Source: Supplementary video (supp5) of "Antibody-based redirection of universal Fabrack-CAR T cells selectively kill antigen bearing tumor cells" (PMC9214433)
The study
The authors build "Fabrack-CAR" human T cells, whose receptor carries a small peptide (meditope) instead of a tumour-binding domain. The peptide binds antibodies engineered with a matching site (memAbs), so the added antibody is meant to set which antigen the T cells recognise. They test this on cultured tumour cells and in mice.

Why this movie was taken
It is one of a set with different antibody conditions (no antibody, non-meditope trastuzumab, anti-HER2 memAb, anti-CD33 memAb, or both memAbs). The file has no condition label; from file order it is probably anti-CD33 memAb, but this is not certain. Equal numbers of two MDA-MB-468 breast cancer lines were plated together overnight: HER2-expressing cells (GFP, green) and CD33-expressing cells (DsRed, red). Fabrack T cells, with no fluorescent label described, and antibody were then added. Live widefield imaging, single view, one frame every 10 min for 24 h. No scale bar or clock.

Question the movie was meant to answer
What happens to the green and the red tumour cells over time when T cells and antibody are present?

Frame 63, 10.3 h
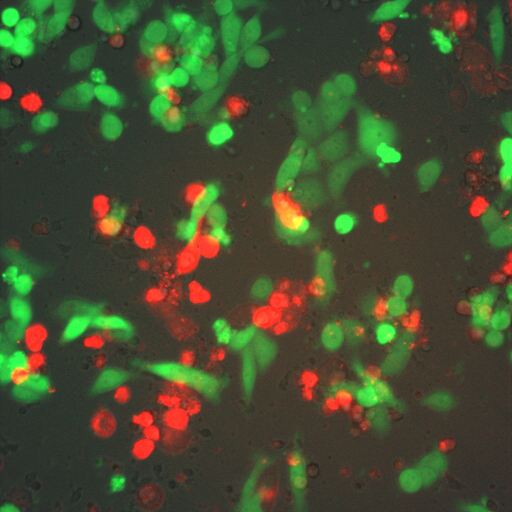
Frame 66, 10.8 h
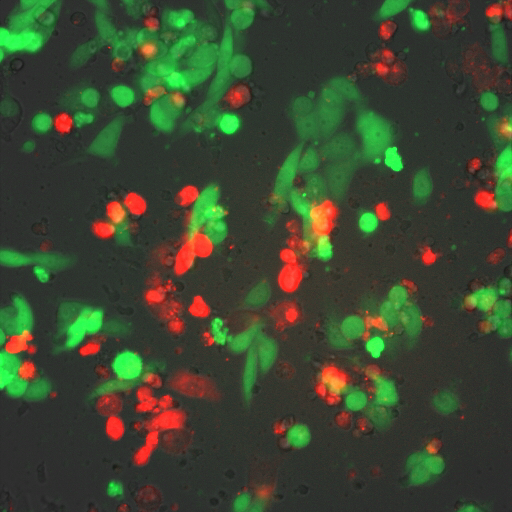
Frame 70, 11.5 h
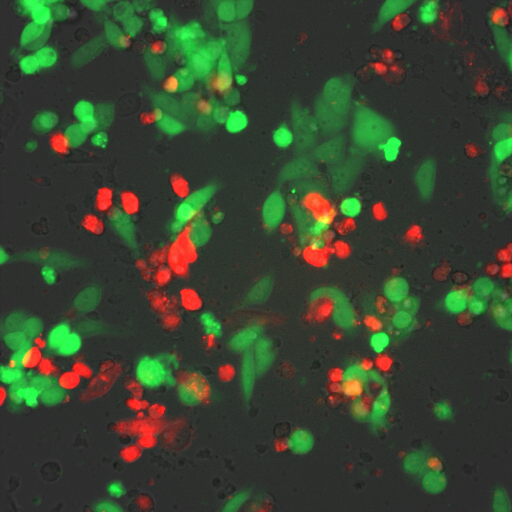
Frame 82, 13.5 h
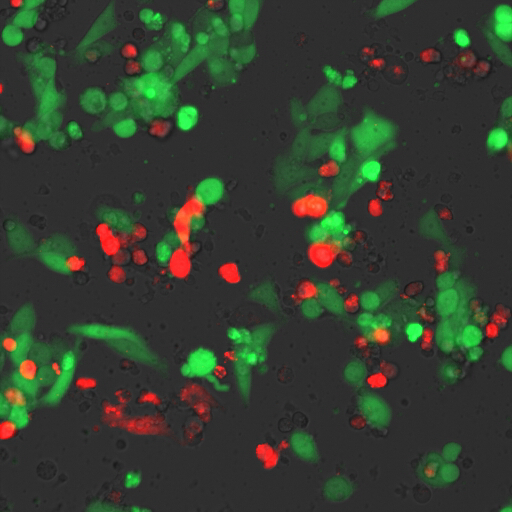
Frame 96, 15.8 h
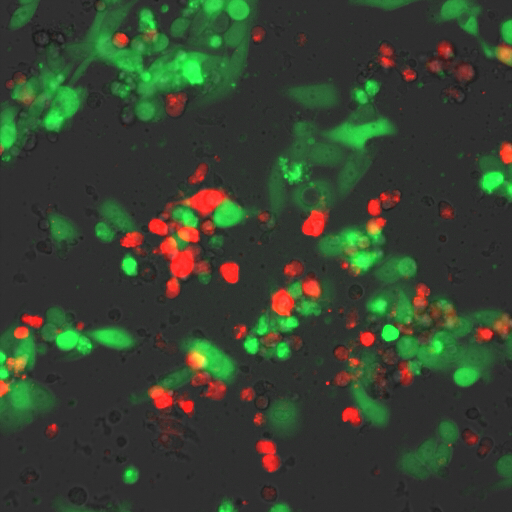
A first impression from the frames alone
Delayed second phase of death in the non-target HER2 line. Seen: HER2 cells mostly spread, divide and re-spread for about 9-10 h while CD33 cells die. HER2 blebbing, lobing and fragmentation then accumulate, often beside CD33 debris. Inference: a delay of many hours fits a signal that builds up (IFN-γ, TNF, Fas ligand), T cells activated on CD33 and then killing promiscuously, or antigen transfer, better than mis-targeting from the start. The first two sister movies, probably no antibody and trastuzumab, lose far fewer HER2 cells, which argues against purely spontaneous death. Known: activated T cells can kill antigen-negative neighbours by these routes. It matters because antibody-set specificity appears to loosen with time.

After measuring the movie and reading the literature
Late break-up of the untargeted tumour cells
In one film where engineered T cells were pointed at the red tumour cells, fragments of the untargeted green cells built up late and rose more than in either of two control films, although most green cells survived and the cause was not tested.

What is missing comes first: nothing in these data tests the cause. There is one anti-CD33 film, T cells carry no label, and no film shows HER2 cells alone with T cells and anti-CD33 antibody.

What is seen is a late excess of fragments of the untargeted green cells. Small sharp GFP blobs stay near 10 for six hours and reach 56 in the last three. The rise is +46, against +14 and +10 in two of two control films. It occurs in four of four quadrants, +8 to +18, while eight of eight control quadrants are lower, though the edge margin is tiny, 8.2 against 8.1, and quadrants of one field are not replicates. The same line under its own antibody fragments far sooner, half-rise 5.0 h against 14.3 h. Focus does not explain the rise, and crops show green cells splitting, but single deaths were not counted.

Three parts of the first reading do not hold. There is no clear second phase: a smooth curve fits almost as well as a break at 10.5 h (SSE 1807 and 1744). Fragments lie no nearer to red debris than intact green cells do, 26.5 and 26.1 px. And most of the line survives: large green bodies go from 90-99 to 85.

The likeliest cause, about 60%, is bystander killing by T cells activated through the anti-CD33 antibody. This is inference. Late background death with field differences, toxicity from dying neighbours, and antigen transfer stay open. The paper adds a complication: this antibody activates the T cells even with no tumour present, about 18% CD107a-positive (Fig 3E), because T cells carry some CD33 (Fig S7). The trigger could therefore be a red tumour cell or another T cell.

The paper does not report the effect. Fig 5D plots HER2 area at about 90-100%, and my area is flat too; thresholded area counts bright fragments and can be topped up by division (Methods; inference). Fig S10 shows a small off-target gap in another cell pair.

The kind of event is well known. BiTE-activated T cells kill antigen-negative neighbours hours after targets (PMC5570333); similar results exist for HER2xCD3 antibodies (PMC11967296) and FAP CAR T cells (PMC11225608). What is left is one more instance, in a universal CAR. HER2 cells alone with T cells and anti-CD33 memAb would be the deciding experiment.

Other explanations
(1) Background late death (spontaneous, light damage, allogeneic T-cell activity) plus field-to-field differences: controls rise +10 to +14 and one control quadrant (+8.1) nearly equals the lowest main quadrant (+8.2). Against: total rise in main is 3-4 times larger and earlier. About 20% as the main cause.
(2) Secondary toxicity or detachment from neighbour death and T-cell clumping: fits late clumps; no debris proximity speaks against a purely local form. About 10%.
(3) Mis-targeting from the start (GFP cells also carrying CD33, memAb on HER2 cells) or delayed antigen transfer: only +5 by 8-10 h is against the first; the second was not tested. About 7%.
(4) Image artefact: focus change goes the wrong way; blobs had to be green-dominant; break-up is visible. Persistence and gathering of fragments inflate the late curve. Under 5%.

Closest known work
Nearest opened: PMC5570333 (passages). BiTE-activated T cells kill EGFR-negative neighbours; on-target lysis within minutes, bystander lysis after several hours; cytokines raise ICAM-1 and FAS; T-cell proximity needed. Same: off-target loss after a delay. Differs: receptor system, antigens, cell lines; mechanism tested there, not here.
PMC11967296 (passages): CD3xHER2 antibody on breast tumoroids; HER2-negative cells lost through IFN-gamma and TNF, also at a distance.
PMC11225608 (passages): FAP CAR T cells kill negative cells only after activation by positive ones.
PMC8583435, PMC10657439: not opened, abstract openings only.
Left as new: only the instance, i.e. a late off-target excess in one Fabrack film that the paper's area measure does not show. No Fabrack report was found in checks.

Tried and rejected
Against the reading: green area and texture index did not separate main from controls, though texture did respond in the anti-HER2 film; no nearness of fragments to red debris; a smooth curve fits nearly as well as a break; lowest main quadrant barely exceeds the highest control quadrant.
Reciprocal test, CD33 cells in the anti-HER2 film: small red blobs 28 to 50, against 18 to 21 and 24 to 33 in controls: suggestive of the same effect, but DsRed puncta and background shifts make it unreliable and red area did not fall.
First analysis run printed nothing.

